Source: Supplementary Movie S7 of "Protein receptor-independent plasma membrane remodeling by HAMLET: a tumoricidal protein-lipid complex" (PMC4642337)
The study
The authors add HAMLET, a complex of partially unfolded human alpha-lactalbumin and oleic acid that kills tumour cells, to cell-free model membranes and to cultured cells, and examine how it interacts with membranes.

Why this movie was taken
It is one of three movies (S5 to S7) following lipid and HAMLET protein together. There are no cells: the objects are synthetic giant unilamellar vesicles of the phospholipid POPC, made in sucrose solution, with labelled HAMLET added to the outside solution (30 µM in the related figure; not stated for this movie). Spinning disc confocal fluorescence, shown in greyscale. Left panel: Oregon Green 488 DHPE, which marks lipid. Right panel: AlexaFluor 568 coupled to the protein part of HAMLET, same field. The printed clock runs from 00:00:00 to 00:00:48, apparently hours:minutes:seconds, over 49 frames, so about 1 s per frame. Time zero relative to HAMLET addition is not stated. A scale bar is drawn, but its length is not given for this movie.

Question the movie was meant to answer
Where is the labelled HAMLET protein relative to the vesicle lipid, and does the distribution or shape of either change over time?

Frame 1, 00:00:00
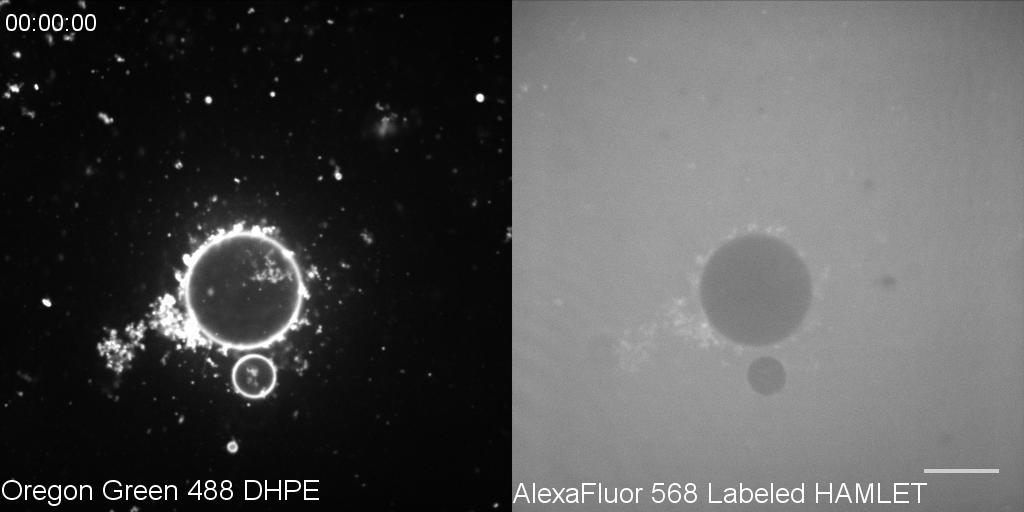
Two giant vesicles, each a closed POPC shell around sucrose solution, serve here as a cell-free stand-in for a cell membrane. With no proteins, cytoskeleton or metabolism, any change in shape or permeability must come from lipid physics and from HAMLET itself. POPC bilayers are fluid at room temperature and normally exclude large polar solutes. HAMLET brings partially unfolded alpha-lactalbumin, with exposed hydrophobic surfaces, and oleic acid, which can insert into bilayers. In earlier work it bound neutral egg-lecithin vesicles at pH 7 without making them leak within a minute, but did breach negatively charged ones (PMC2826418). The experiment asks where the protein goes, and whether the membrane reorganises or begins to leak.

At this first time point both vesicles are intact and taut, with continuous, round DHPE-labelled outlines. Their membranes act as barriers: the lumens are about 20% and 12% darker than the surrounding labelled HAMLET, and out-of-focus light or earlier entry could supply the rest. The smooth membrane shows no obvious HAMLET rim, so binding there is weak or hidden by the bright bath. HAMLET signal is instead raised on lipid-rich clusters outside the larger vesicle, by about 7% on the dense mass at one side. Lipid clusters within the outlines have at most a trace of HAMLET signal. Some of the outer signal could be lipid-dye bleed-through, and clusters left from preparation could have captured protein, so the frame alone does not show that HAMLET has changed the membrane.

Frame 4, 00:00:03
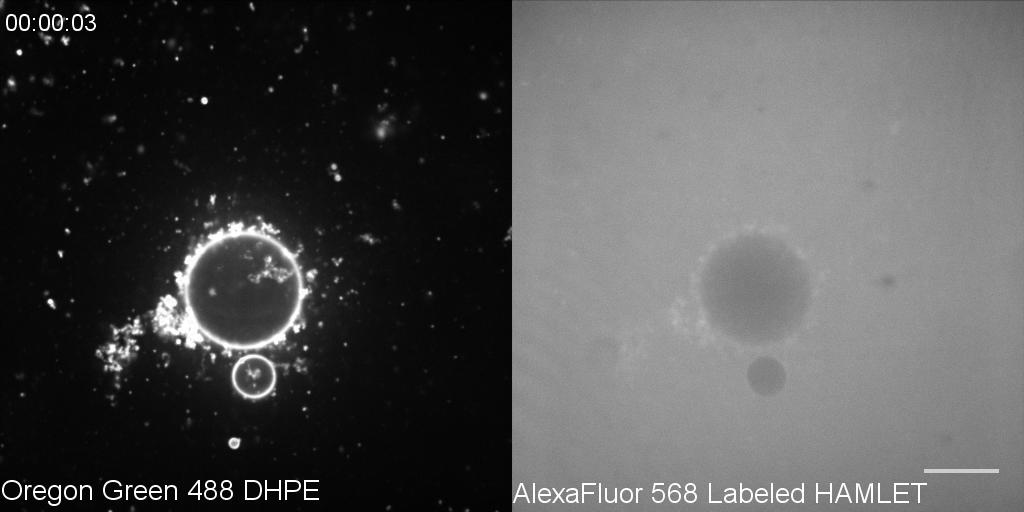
The larger vesicle shows no proven breach, although its dark lumen turns soft-edged between 2 and 3 s. HAMLET signal rises just inside the membrane, from about 87% to 94% of the bath, while the centre stays near 81%. Protein diffusing inward from a leak could look like this for a moment, but so could a focal plane moving during the HAMLET exposure.

Focus is the likelier cause. HAMLET signal on the lipid clusters outside this vesicle blurs in the same frame, which a leak would not do. The smaller vesicle keeps a sharp, dark lumen, but this does not argue for a leak next door. A sphere cut near its equator has upright walls whose edge barely moves with height, whereas one cut away from its equator has sloping walls that smear at once. The larger vesicle is probably cut in that second way.

The larger vesicle's DHPE-labelled shell remains sharp, round and continuous, so it has not burst; its lipid image was probably taken just before the plane moved. The softer HAMLET on the outer clusters is then optical, not bleaching or release.

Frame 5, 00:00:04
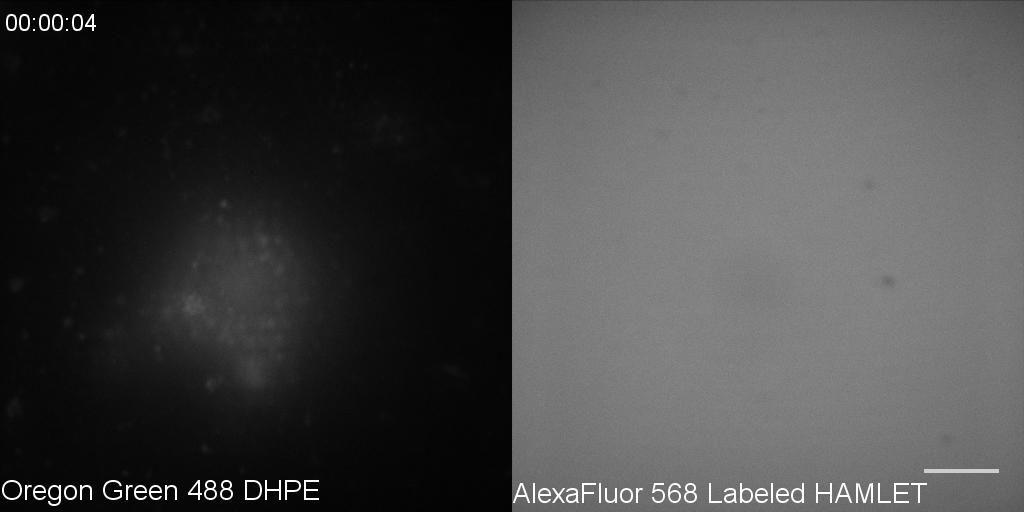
No membrane event can be read from this interval, because the focal plane has moved away from the vesicle equators. DHPE-labelled lipid blurs and dims within one second across the whole field, including scattered particles far from the vesicles, and the labelled bath itself loses about 16% of its brightness. Bursting of two vesicles would not do that. The plane has probably reached the edge of the solution, near the chamber surface. Lipid haze and clusters still mark where both vesicles lay, so they probably remain in place.

HAMLET no longer outlines the smaller lumen, and only a faint central shadow, about 3% below the bath, marks the larger one. A plane beyond the vesicles would give this result, so it is not evidence that either lumen has filled. The shadow may be protein still partly excluded from the larger vesicle, seen out of focus.

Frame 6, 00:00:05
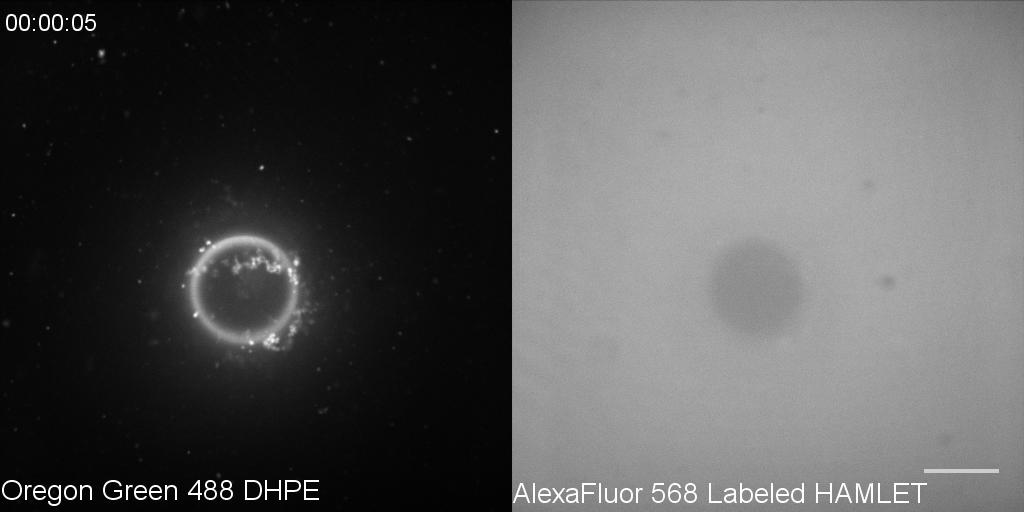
One vesicle now stands intact and still holds back labelled HAMLET. Focus has partly returned, showing a round, continuous DHPE-labelled shell as a broad soft band, with a lumen about 14% darker than the bath at its centre. The lumen's edge is gradual, as expected where the plane cuts a sloping wall away from the equator, so the gradient is not evidence of protein entering. The vesicle lies where the larger shadow lay at 4 s, so it is probably the larger one, cut through a narrower cap. Its residual lumen signal still allows slow or partial entry, or out-of-focus bath light.

The second vesicle is absent from this plane. It may lie at another height, or it may have burst or drifted; its loss was not seen, and the scattered lipid particles do not clearly match those at 4 s.

Lipid beads and aggregates decorate the shell, with a chain of clusters within its outline. HAMLET is enriched neither there nor along the rim, so any bound protein is too sparse to stand out from the bath in this plane.

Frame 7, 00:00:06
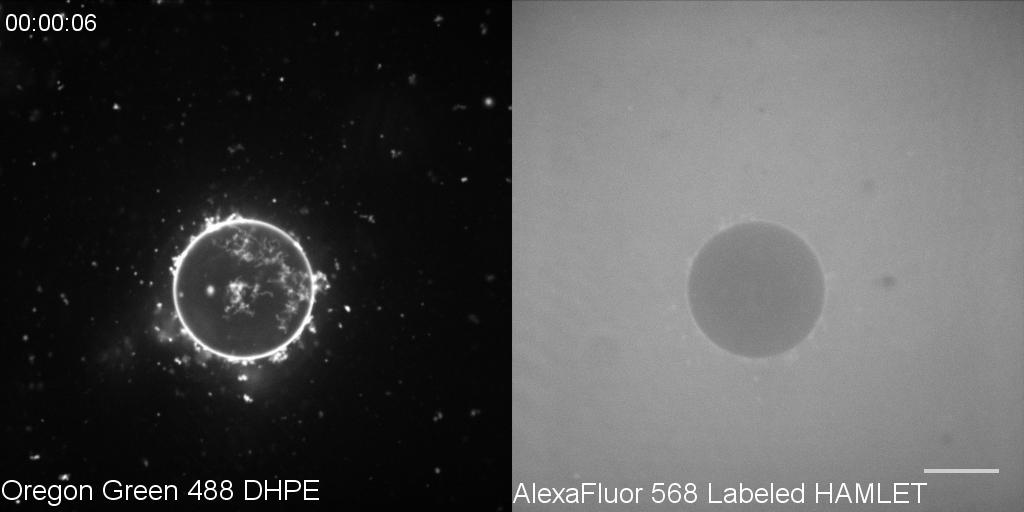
The membrane is still intact and acting as a barrier to HAMLET: the DHPE-labelled shell is a sharp, round, closed line, and the lumen inside is about 18% darker than the protein bath. The outline is about 37% wider than a second ago, but lipid membranes rupture after only about 2 to 4% area stretch (PMC8564416), so the vesicle did not swell. The focal plane has most likely moved toward its equator, or this is another vesicle. The 5 s view was therefore probably off-equator, and some of its lumen signal was out-of-focus bath.

With the rim sharp, HAMLET forms a faint brighter edge outside the membrane. The edge is stronger where lipid tufts sit on the shell and only about 3% above the bath on the smoothest stretches, so it mostly follows the tufts and does not establish binding to the smooth bilayer. Inside the outline, DHPE reveals branched, thread-like lipid, probably tubules or strings of small vesicles. A trace of HAMLET-channel signal follows them, little enough to be dye bleed-through. The threads may predate HAMLET, although membrane pulled inward by the interaction remains possible.

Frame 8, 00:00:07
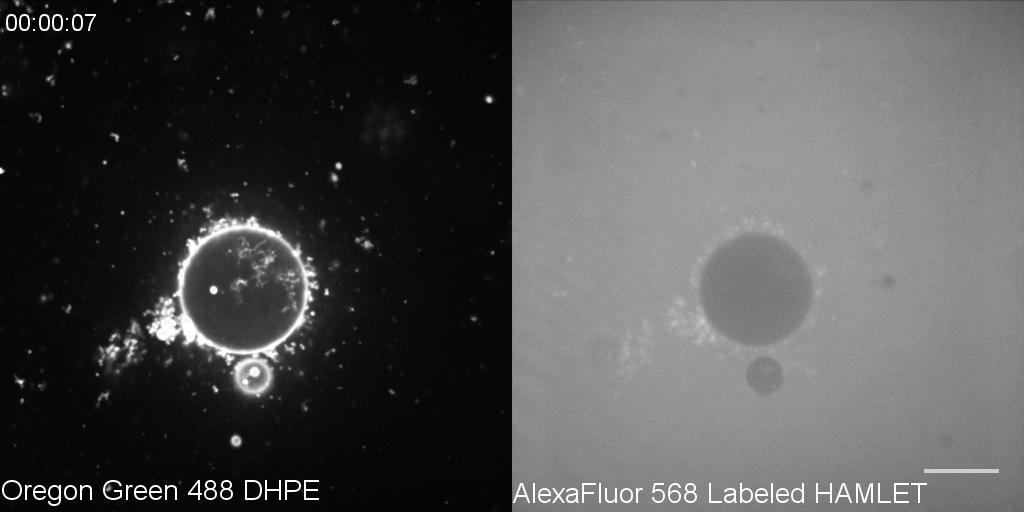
Both vesicles are intact and still exclude HAMLET: the smaller one is back beside the larger, and both lumens are about as dark relative to the bath as at the start (near 20% and 12% below it). A vesicle cannot reassemble or empty itself within seconds, so the smaller one was hidden at another height, and neither has gained detectable protein in these seven seconds. The larger shell's narrowing by about 9% since 6 s likewise fits a plane moving off its equator, not loss of lumen volume. Its excluded HAMLET area is smaller than the lipid shell and matches its size at 0 to 2 s, so the plane probably moved between the two exposures, back to about the starting height.

HAMLET again marks the lipid mass beside the larger vesicle as strongly as at the start, about 7% above the bath. The protein may favour this dense, irregular lipid over the smooth bilayer, though dense membrane also offers more binding sites and more dye to bleed through. Lipid threads and small vesicles lie within the outlines, but this second's comparison with HAMLET is unreliable because the two images differ in height.

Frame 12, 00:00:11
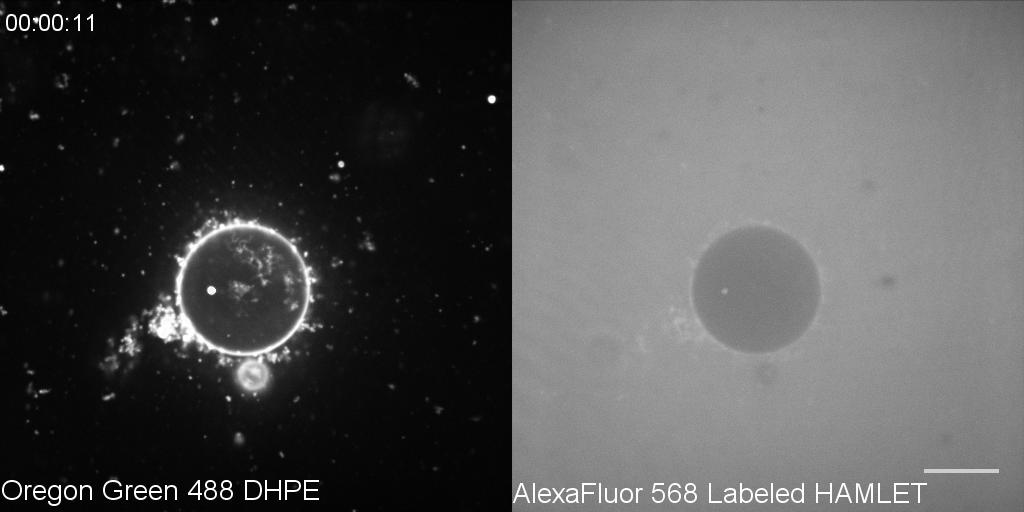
The larger vesicle stays sealed to HAMLET: its lumen remains about 19% darker than the bath for four more seconds, with no inward advance of protein. From 8 s the excluded area fills the whole DHPE outline, supporting the view that the mismatch at 7 s came from focus moving between exposures. The faint HAMLET edge outside the shell follows the lipid tufts, and on the smoothest stretches is only about 2% above the bath, so binding to the plain bilayer is sparse or absent and does not measurably breach it.

The smaller vesicle's HAMLET shadow fades within a second, but its lipid outline also softens, so this plane probably passes off its equator; leakage cannot be judged.

One compact lipid body inside the larger outline shows a distinct HAMLET-channel spot from 8 s. It may have bound protein, perhaps through a connection to the outside, but bleed-through from its intense, saturated lipid dye is possible. The looser threads shift and rearrange, as thermally moving fluid membrane would. They carry only a faint HAMLET-channel trace, less than half that of external lipid of similar brightness, which fits membrane shielded inside a sealed vesicle.

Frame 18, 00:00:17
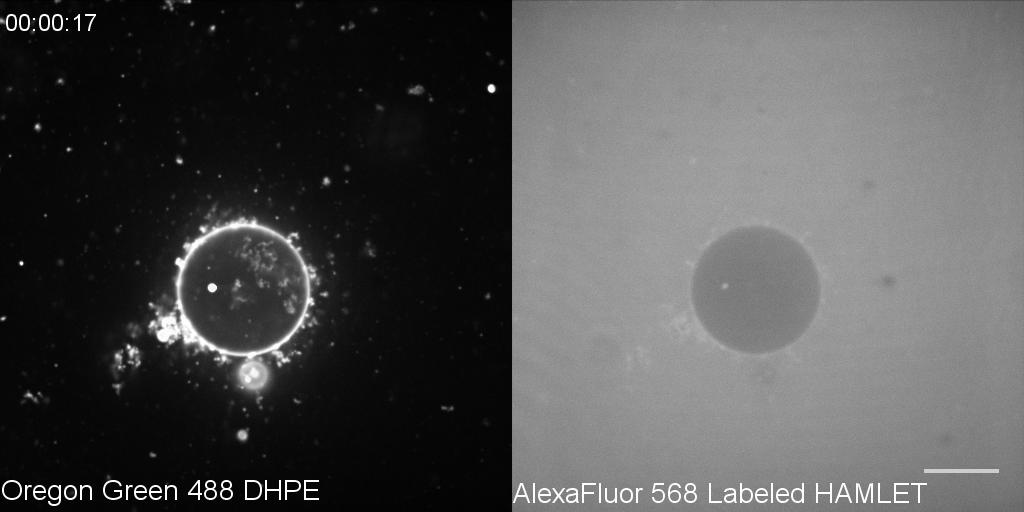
The larger vesicle remains a sealed barrier, so six more seconds of HAMLET contact bring no detectable leak or shape change. Its DHPE-labelled shell stays round and its lumen evenly darker than the bath.

The membrane material attached outside is more mobile. The lipid trailing beside the vesicle draws into a clump, leaving a wider gap from the dense mass at the shell. Both still carry weak HAMLET signal, so the signal moves with the lipid. Thermal motion or gentle flow could cause this; HAMLET bridging the aggregates is possible but not shown.

The compact body within the outline keeps its HAMLET spot and barely moves, while the nearby threads rearrange with only a trace. A similarly bright lipid bead in the bath shows little HAMLET signal. This does not settle whether the spot is bleed-through: both objects saturate the lipid image, so their true brightness may differ, and a small hollow vesicle also displaces bright bath. The smaller vesicle stays beside the larger one, with two distinct lipid bodies within its outline from about 15 s, probably enclosed or overlying membrane; its permeability remains unreadable.

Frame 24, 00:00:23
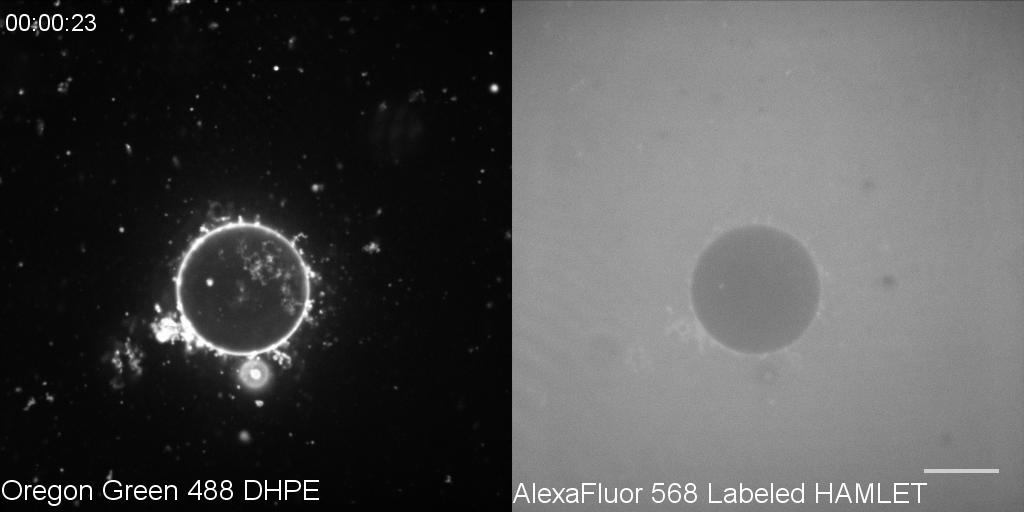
The larger vesicle's membrane still holds HAMLET out: its DHPE-labelled shell keeps the same round outline, and its lumen stays evenly darker than the bath for another six seconds. Any entry is too slow to detect here, so HAMLET contact alone has not opened a large, lasting pore.

The compact lipid body within the outline dims, recovers and dims again in the lipid channel while the shell stays sharp, so it is probably bobbing through the focal plane although it shifts little sideways. Its HAMLET signal falls to less than half from 19 s, as either bound protein or dye bleed-through leaving focus would.

The smaller vesicle still shows two lipid bodies at 19 s; the lesser one slides to its edge at 20 s and is lost by about 21 s. Movement out of focus or overlap is likelier than fusion, which was not seen. A short lipid link to the larger shell suggests tethering and would explain why the pair stays together.

Outer aggregates keep weak HAMLET signal without further build-up, suggesting binding there, if present, is already near steady.

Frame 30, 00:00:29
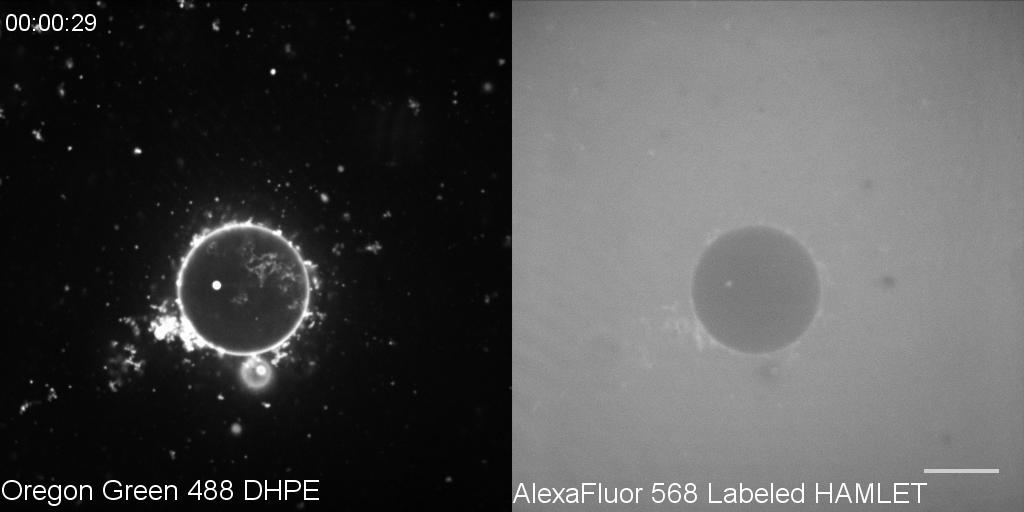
The larger vesicle is still sealed to HAMLET: its DHPE-labelled shell stays round, and its lumen remains evenly darker than the bath with no inward gradient. The smaller vesicle's HAMLET shadow also returns gradually, deepening from about 4% to 7% below the bath as its lipid ring sharpens, and is clearest at 28 to 29 s. It therefore probably still excludes protein, and its earlier faded shadow came from its height relative to the focal plane rather than from filling.

Lipid within the larger outline keeps moving without building up or dispersing. The threads change shape each second but stay mostly on one side, so they are probably anchored to the membrane or to one another. The compact body brightens in lipid as it drifts, and its HAMLET spot becomes clearer too, which fits movement into focus but still cannot separate bound protein from bleed-through.

Outside, the loose clump spreads back toward the dense mass, so the earlier gap was not a lasting separation. HAMLET signal on that mass stays about 5 to 7% above the bath with no trend, so no new binding is detected.

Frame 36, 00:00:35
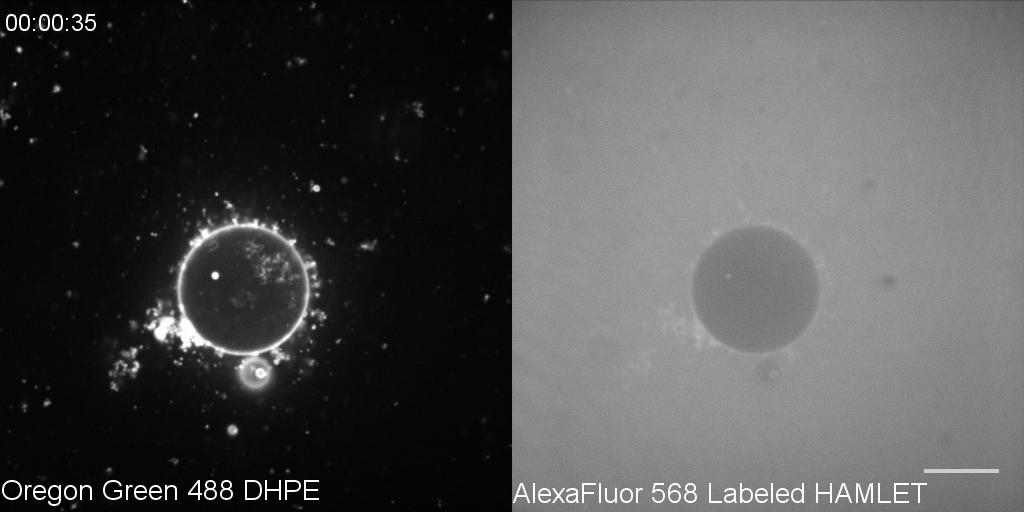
The larger vesicle stays sealed through six more seconds of HAMLET contact: its DHPE-labelled shell keeps its size and round outline, and its lumen remains evenly darker than the bath. The smaller vesicle's dark HAMLET shadow also persists, supporting the view that it still excludes protein.

The lipid body within the smaller vesicle's outline now resolves as a tiny ring, so it is probably a nested or overlying vesicle rather than a solid aggregate. A faint HAMLET spot coincides with it, which could be bound protein or dye bleed-through, as for the compact body in the larger vesicle. That compact body drifts slowly in one direction while the threads only writhe in place, so it is probably free in the lumen and they are anchored. Its HAMLET spot fades as its lipid signal shrinks, again consistent with leaving focus.

Outside, the loose clump compacts and separates from the dense mass again, still weakly carrying HAMLET. Short lipid tufts on the shell flutter without lasting growth, so HAMLET shows no progressive remodelling here.

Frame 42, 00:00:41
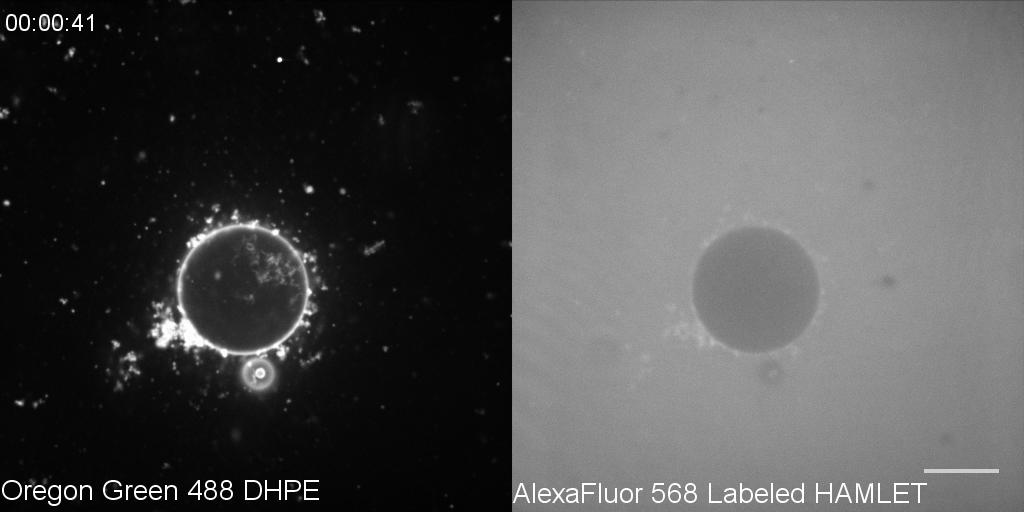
The larger vesicle's membrane is still sealed to HAMLET. Its DHPE-labelled shell keeps its roundness and, within about 1%, its size, and its lumen stays evenly darker than the bath, so another six seconds of contact bring neither measurable entry nor shape change.

The movement is in the internal lipid. The compact body's sideways drift stops, and it fades from about 39 s while the shell stays sharp, so it is probably leaving the focal plane rather than dissolving. Movement in depth again suggests it is free in the lumen. Its HAMLET spot almost disappears with it: once the lipid is no longer saturated, the remaining HAMLET signal is only about 3 to 4% of the lipid signal, similar to lipid particles in the bath, so dye bleed-through could account for it.

The tiny ring in the smaller vesicle shifts from one side toward the centre of the outline, and its faint HAMLET spot follows, leaving a dark surround. The surround indicates that the smaller vesicle still excludes protein. The spot could be protein bound to the nested membrane, an inward pocket open to the bath, or dye bleed-through.

Outer aggregates keep weak HAMLET without build-up.

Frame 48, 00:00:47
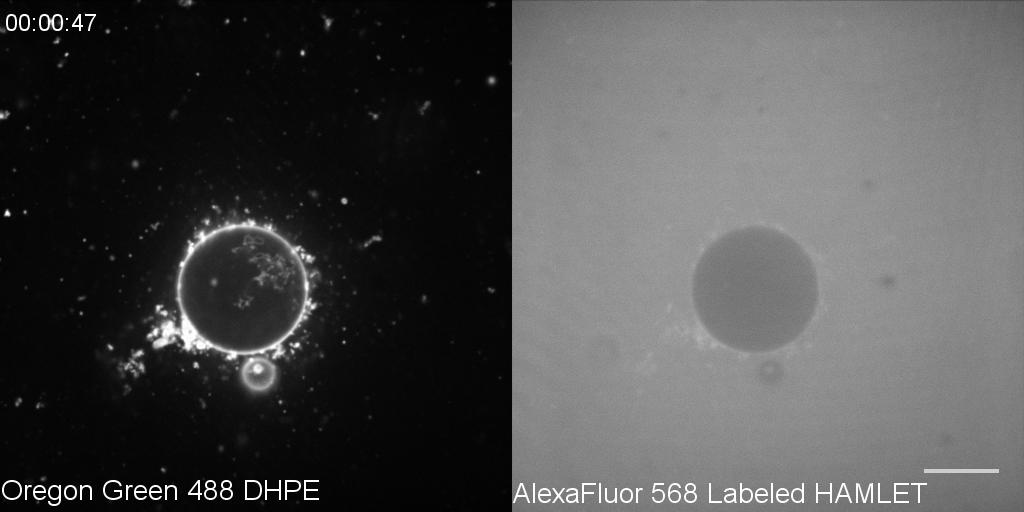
The larger vesicle's POPC membrane remains sealed to HAMLET almost to the end of the movie. Its DHPE-labelled shell keeps its size and roundness, and its lumen stays evenly darker than the bath. The smaller vesicle also keeps its dark HAMLET shadow, so neither shows detectable filling.

The nested ring inside the smaller vesicle's outline blurs at about 44 to 45 s, then sharpens closer to the side facing the larger vesicle. This fits a small vesicle wandering in depth and sideways, more like a free body than a fixed inward pocket. Its HAMLET spot is too faint to follow reliably. In the larger vesicle, a small tangle near the middle becomes clearer while the main threads writhe in place; it probably moved into focus rather than formed anew. At 43 s a strand from the main threads reaches toward it, which suggests the two belong to one flexible network.

The outer lipid still carries weak HAMLET signal without build-up. At similar lipid brightness this signal is at least twice that on the enclosed threads, which is easier to explain by protein bound to exposed lipid than by bleed-through alone. The smooth bilayer shows no clear binding and neither vesicle is visibly remodelled, although slower leakage or changes before recording remain possible.

